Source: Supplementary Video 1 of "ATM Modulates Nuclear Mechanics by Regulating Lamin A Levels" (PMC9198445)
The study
ATM is a kinase best known for its role in the DNA damage response. The authors inhibit, deplete or delete it in human and mouse cells and ask whether this affects lamins (nuclear envelope proteins) and the mechanical behaviour of the nucleus.

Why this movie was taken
It compares one mouse embryonic fibroblast of each genotype in a microfluidic micropipette aspiration device. Top panel: Atm wild-type (label ATM WT). Bottom panel: Atm deleted (label ATM Null). Suspended single cells are caught in pockets, and a controlled applied pressure pushes them towards a narrow channel of 3 × 5 µm cross-section, seen at the left of each pocket. Grey is bright-field; blue is Hoechst 33342, which labels DNA and so marks the nucleus. The printed clock runs from 0 to 245 s over 50 frames, about 5 s apart. Scale bar 5 µm.

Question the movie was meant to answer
How does the nucleus of each genotype behave over time at the channel under applied pressure, and do the two differ?

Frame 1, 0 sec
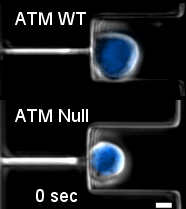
Each suspended fibroblast is being pressed against an opening much narrower than its nucleus, so the nucleus is the main obstacle to its passage. The cortex and cytoplasm generally yield quickly. The nucleus is stiffer, because it contains chromatin, which resists small strains, inside a lamina of A- and B-type lamins, with A-type lamins especially important against large deformations. Under steady pressure, nuclei in other aspiration work deform viscoelastically, with a fast elastic bulge followed by slower creep. How far and how fast the Hoechst-labelled DNA enters the channel will therefore report nuclear compliance, and the comparison asks whether losing ATM alters it, possibly through the lamins.

At 0 s both nuclei are still rounded and compact in their pockets, with no clear DNA signal inside either channel. The wild-type nucleus is roughly 10–12 µm across and the Atm-null one about 10 µm, so each must narrow several-fold to enter. The channel already looks dimmer just inside each mouth, probably because a short tongue of DNA-free cytoplasm has entered ahead of the nucleus. The null nucleus starts smaller and lies closer to the mouth; with one cell per genotype, size and starting position could also affect entry, independently of stiffness.

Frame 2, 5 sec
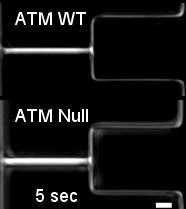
Both fibroblasts have left their pockets, so neither nucleus is under measurement at 5 s, and this interval says nothing about nuclear stiffness. It would be wrong to read the loss as rapid passage. Neither channel contains a recognisable deformed nucleus, and squeezing an entire 10–12 µm nucleus through 3 × 5 µm within 5 s, in both genotypes at once, is unlikely, though the gap between frames cannot exclude it. More probably, the cells were flushed back out to clear the pockets for new ones, as is usual in such devices, or the 0 s image is a preview from another time. The 0 s frame should therefore not be taken as the start of a continuous aspiration.

The channel just inside each mouth has brightened now that the cells are gone, most clearly in the null panel, which supports the earlier idea that a DNA-free cell protrusion occupied it. The genotype comparison must wait for cells to be seated there.

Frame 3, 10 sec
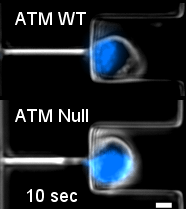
A fibroblast has now seated in each pocket, so the aspiration proper probably starts within this interval, and the return of cells fits the earlier idea that the pockets were cleared and reloaded. The Atm-null cell has already sent a DNA-free tongue roughly 8 µm into the channel, seen as dimming of the bright lumen. Its nucleus follows, tapering into a tip about 2 µm past the mouth. This order fits a soft cortex and cytoplasm yielding first, and the stiffer nucleus beginning its fast elastic bulge.

The wild-type nucleus is pressed against the mouth but remains rounded. Only a faint Hoechst haze, possibly blur, and about 2 µm of dimming extend beyond it.

The null nucleus may be more compliant, but each cell arrived at an unknown moment within these 5 s, so a head start could explain the difference. The earlier size caveat does not carry over: this null nucleus is no smaller than the wild-type one.

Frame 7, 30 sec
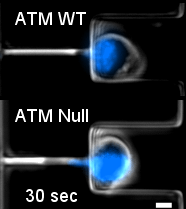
The Atm-null nucleus is creeping into the channel while the wild-type nucleus barely yields. In 20 s the null DNA tip lengthens from about 2.5 to 7 µm, and its advance per 5 s falls from about 1.5 to 0.9 µm. This marked early slowing looks like the passage from a fast elastic bulge into viscoelastic creep, with chromatin and lamina rearranging under sustained load. The wild-type nucleus gains only about 1 µm and shows a faint tip, about 2–2.5 µm past the mouth, with most of its body still rounded behind the wall.

A head start now looks inadequate as an explanation: the null cell had at most 5 s on the wild-type cell, yet after 20 more seconds the wild-type tip only matches where the null tip began. Brighter Hoechst could exaggerate the null tip, but the DNA-free tongues, which do not depend on the dye, also differ, gaining roughly 6 µm versus 2–3 µm. A softer nuclear lamina would fit, but a softer cytoplasm or cell-to-cell variation could contribute.

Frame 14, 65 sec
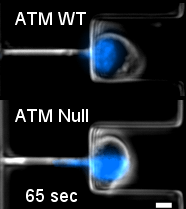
The Atm-null nucleus keeps creeping into the channel at a declining rate: its DNA tongue lengthens from about 7 to 11.5 µm, roughly 0.65 µm per 5 s against 0.9 or more before. With no sudden jump and the tongue still continuous with the nuclear body, this fits gradual stretching of lamina and chromatin rather than abrupt failure, although Hoechst cannot show small envelope ruptures. The leading 4–5 µm of the tongue already stains only about half as strongly as the chromatin behind it, so chromatin probably lags the foremost part of the nucleus. The nuclear body is visibly giving up material: its silhouette is about a quarter smaller than when the cell was seated.

The wild-type nucleus also creeps, but its faint tip gains only about 1 µm, to roughly 3 µm. Both therefore deform slowly, and they differ in extent.

The cytoplasm leads in both cells, advancing about 6 µm in the null. In the wild type, a paler DNA-free segment pushes ahead of the darker cell material from about 45 s, probably clear cytoplasm or a bleb, and takes the front from about 4 to 8.5 µm. The two fronts therefore differ much less over this interval than the nuclei, whose advances differ about fourfold. This favours a more compliant null nucleus, although the yielding nucleus or a softer cytoplasm may help the null front along.

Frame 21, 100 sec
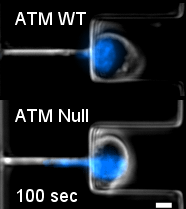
The Atm-null nucleus is still in slow creep, with its lamina and chromatin probably rearranging under load. Its DNA tongue advances smoothly from about 11.5 to 14.5 µm, roughly 0.4 µm per 5 s against 0.65 before, without a jump. The leading 4–5 µm still carry weaker, patchier Hoechst signal than the tongue behind, and this weak zone keeps its length as it moves, so it is carried forward rather than drawn out. Chromatin is probably thinned there; local envelope weakening is possible but cannot be seen with a DNA dye. The nuclear body draws back from the rear of the pocket by less than 1 µm and goes on shrinking.

The wild-type nucleus gains about 1 µm, reaching roughly 4 µm, and its main body remains rounded. It is therefore still yielding slowly, not stalled.

The null cell front advances 4–5 µm and nears the channel's far end, against about 2.5 µm for the pale leading segment of the wild-type cell. The fronts differ about twofold while the nuclear tips differ three- to fourfold, so the larger contrast still lies in the nucleus, although whole-cell softness or the nucleus gating the front remains possible.

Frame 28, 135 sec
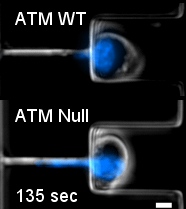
The Atm-null nucleus keeps creeping, now at a nearly steady pace: its DNA tip advances from about 14 to 17 µm, roughly 0.35 µm per 5 s against 0.4 before. The weakly stained tip and the brighter chromatin behind it move forward together while the rear of the nuclear body recedes by about 1 µm. The body is therefore probably feeding the tongue, as lamina and chromatin are drawn in, rather than the tip alone thinning further. No jump or detached DNA suggests gross rupture.

The bright spot at the channel's far end fades within about 10 s, so the null cell front has probably reached the exit, and its advance can no longer be compared with the wild type's. Nuclear creep does not speed up afterward, which fits the nucleus itself limiting its entry, though it does not exclude a softer cytoplasm.

The wild-type nucleus gains about 1 µm, to roughly 5 µm, with its body still rounded. Its rate is close to steady too, less than half the null's.

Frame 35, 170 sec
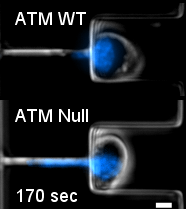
The Atm-null nucleus is still creeping into the channel without approaching a plateau. Its DNA tip moves from about 17 to 19.5 µm, roughly 0.35 µm per 5 s, only a little slower than in the previous interval. Aspirated mouse fibroblast nuclei in other work pass from early creep to a steady viscous flow (PMC7175345), but so small a change in rate cannot separate that from creep that keeps decelerating gently. Either way, lamina and chromatin keep yielding rather than reaching elastic balance with the load.

The body is supplying the tongue: the brighter chromatin behind the tip advances about 2.5 µm while the body's rear recedes about 1 µm, and the body's silhouette is now roughly half its area at 10 s. If the tongue filled the 3 × 5 µm channel it would hold nearly 300 µm³, and a loss of that order is plausible for a nucleus that began about 12 by 10 µm across, though its depth is unseen. The body's fading Hoechst signal is weaker evidence, because it loses more than the tongue gains and the wild-type nucleus fades too, so dye bleaching probably contributes.

The wild-type nucleus gains only about 0.5 µm, to nearly 6 µm, and its body stays rounded.

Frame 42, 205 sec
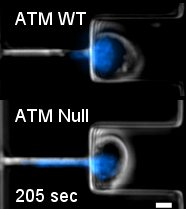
The Atm-null nucleus is still creeping inward, but it is slowing. Its DNA tip goes from about 19.5 to 21.5 µm, roughly 0.25 µm per 5 s against 0.35 before, without a jump. The tip positions since 30 s rise roughly as the square root of loading time, which looks more like power-law creep, in which chromatin and lamina relax over many timescales, than like flow at a constant rate. Growing wall drag on the longer tongue could also slow it. Brighter chromatin behind the tip advances about 1.5 µm while the body's rear recedes about 1 µm, so transfer from body to tongue continues.

The wild-type nucleus gains about 0.5 µm, to nearly 6.5 µm, with its body rounded. The pale leading segment of the wild-type cell barely moves and ends about 6 µm ahead of the DNA, so its cytoplasm is well in front of the nucleus rather than pressed against it. The wild-type DNA follows a broadly similar slowing curve at about one-third the extent, so the cells probably differ mainly in compliance, though the faint wild-type tip makes its curve uncertain.

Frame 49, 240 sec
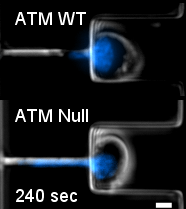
The Atm-null nucleus is still creeping at 240 s, more slowly than before. Its faint DNA tip gains about 1 µm, to roughly 22.5 µm, and the brighter chromatin behind gains about 1.2 µm while the body's rear recedes under 1 µm. Chromatin is therefore still feeding the tongue without a visible break. Square-root creep would have carried the tip nearly 2 µm, so the tip now falls clearly short of it, while the brighter chromatin falls only slightly short. Wall drag on the longer tongue or stiffening of the stretched lamina could brake the nucleus, and fading Hoechst could hide part of the faint tip.

The wild-type DNA tip gains less than 0.5 µm, to between 6 and 7 µm, and the cell front hardly moves, still about 6 µm ahead. The cortex or the pale segment at the front may have come close to balance with the pressure while the nucleus is still yielding slowly.

Neither nucleus has fully entered, but the null one reaches over three times as far. A weaker lamina, perhaps with less A-type lamin, is a plausible guess; testing it needs more cells, lamin measurements and lamin restoration.

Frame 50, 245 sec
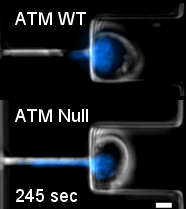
Neither nucleus changes measurably in these last 5 s. The Atm-null DNA tip moves by no more than about 0.3 µm, roughly what its recent slow creep predicts and close to frame-to-frame variation, and the wild-type tip and cell front look unchanged. An interval this short cannot show whether either nucleus has stopped, but it does rule out a late collapse or sudden passage. The null nucleus ends as a continuous DNA tongue of about 22–23 µm still joined to its body, against about 7 µm in the wild type.

The movie ends with no visible release of load, so recoil is never tested, and reversible stretch cannot be separated from permanent flow of lamina and chromatin. My weaker-lamina guess fits such large deformation, since A-type lamins dominate resistance there in other work. Looser chromatin, a softer cytoplasm or ordinary cell-to-cell variation could also contribute in this single pair.

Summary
Applied pressure forces each fibroblast against a channel narrower than its nucleus. Cytoplasm enters first; the nucleus follows only as its chromatin and lamina yield, so the Hoechst-labelled tongue reports nuclear deformation. The cells at 0 s were gone by 5 s, probably flushed out. New cells were seated by 10 s, when the measurement effectively begins.

The Atm-null nucleus already had a DNA tip about 2 µm inside, which reached 7 µm at 30 s, 14.5 µm at 100 s, 21.5 µm at 205 s and 22–23 µm at 245 s. The wild-type tip reached about 2–2.5, 4, 6–6.5 and 6–7 µm at the same four times, while its nuclear body stayed rounded. Both nuclei slowed gradually, as expected of viscoelastic creep with many relaxation times. The null tongue stayed continuous with its body, whose silhouette shrank to well under half its starting area, so chromatin was drawn forward without visible breakage. Neither nucleus passed through fully, and no release of load tested recoil.

The cytoplasm differed less. The null front probably reached the channel's far end, over 25 µm in, by about 115 s; a pale DNA-free segment led the wild-type cell to about 11 µm by 100 s and nearly stopped at about 13 µm.

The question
In this pair, the Atm-null nucleus deforms faster and over three times as far as the wild-type nucleus, and both creep with decelerating advance. The movie answers the behavioural question clearly for these two cells, but only partly for the genotypes, because there is one cell of each. The difference is evident by 30 s and grows through 100, 205 and 245 s; a head start of at most 5 s cannot explain it, nor can a smaller nucleus, since the null one looks the larger when seated. The 0 and 5 s frames should be excluded. A more compliant nucleus is the likeliest reading, but softer cytoplasm may contribute. Lamins are not labelled, so a weaker lamina remains a guess.

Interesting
First, weakly and patchily stained chromatin leads the null tongue from about 45–65 s, in a zone that stays 4–5 µm long as it advances. Chromatin may be thinned there, or the envelope may be bulging ahead of it. I am fairly sure of the weak signal, unsure of the cause. Lamin A/C and lamin B1 imaging with a nuclear-localised fluorescent protein would show lamina dilution or rupture.

Second, the null nucleus recedes from the cell's rear between 100 and 245 s while the rear outline hardly moves. Cytoplasm probably fills the gap, suggesting weak nucleus–cortex coupling. The gap is clear; the coupling idea is speculative. Disrupting LINC complexes or actin in both genotypes would test it.

Third, the null tip follows roughly the square root of loading time until about 205 s and then falls below it, and the wild-type curve is similar in shape at about one-third the extent. ATM loss may change stiffness more than relaxation dynamics, with drag or lamina stiffening slowing the longest tongue. Confidence is low to moderate, because the wild-type exponent depends on where its faint tip is placed. Fitting many cells at several pressures, then releasing the load and restoring ATM or lamin A, would test this.

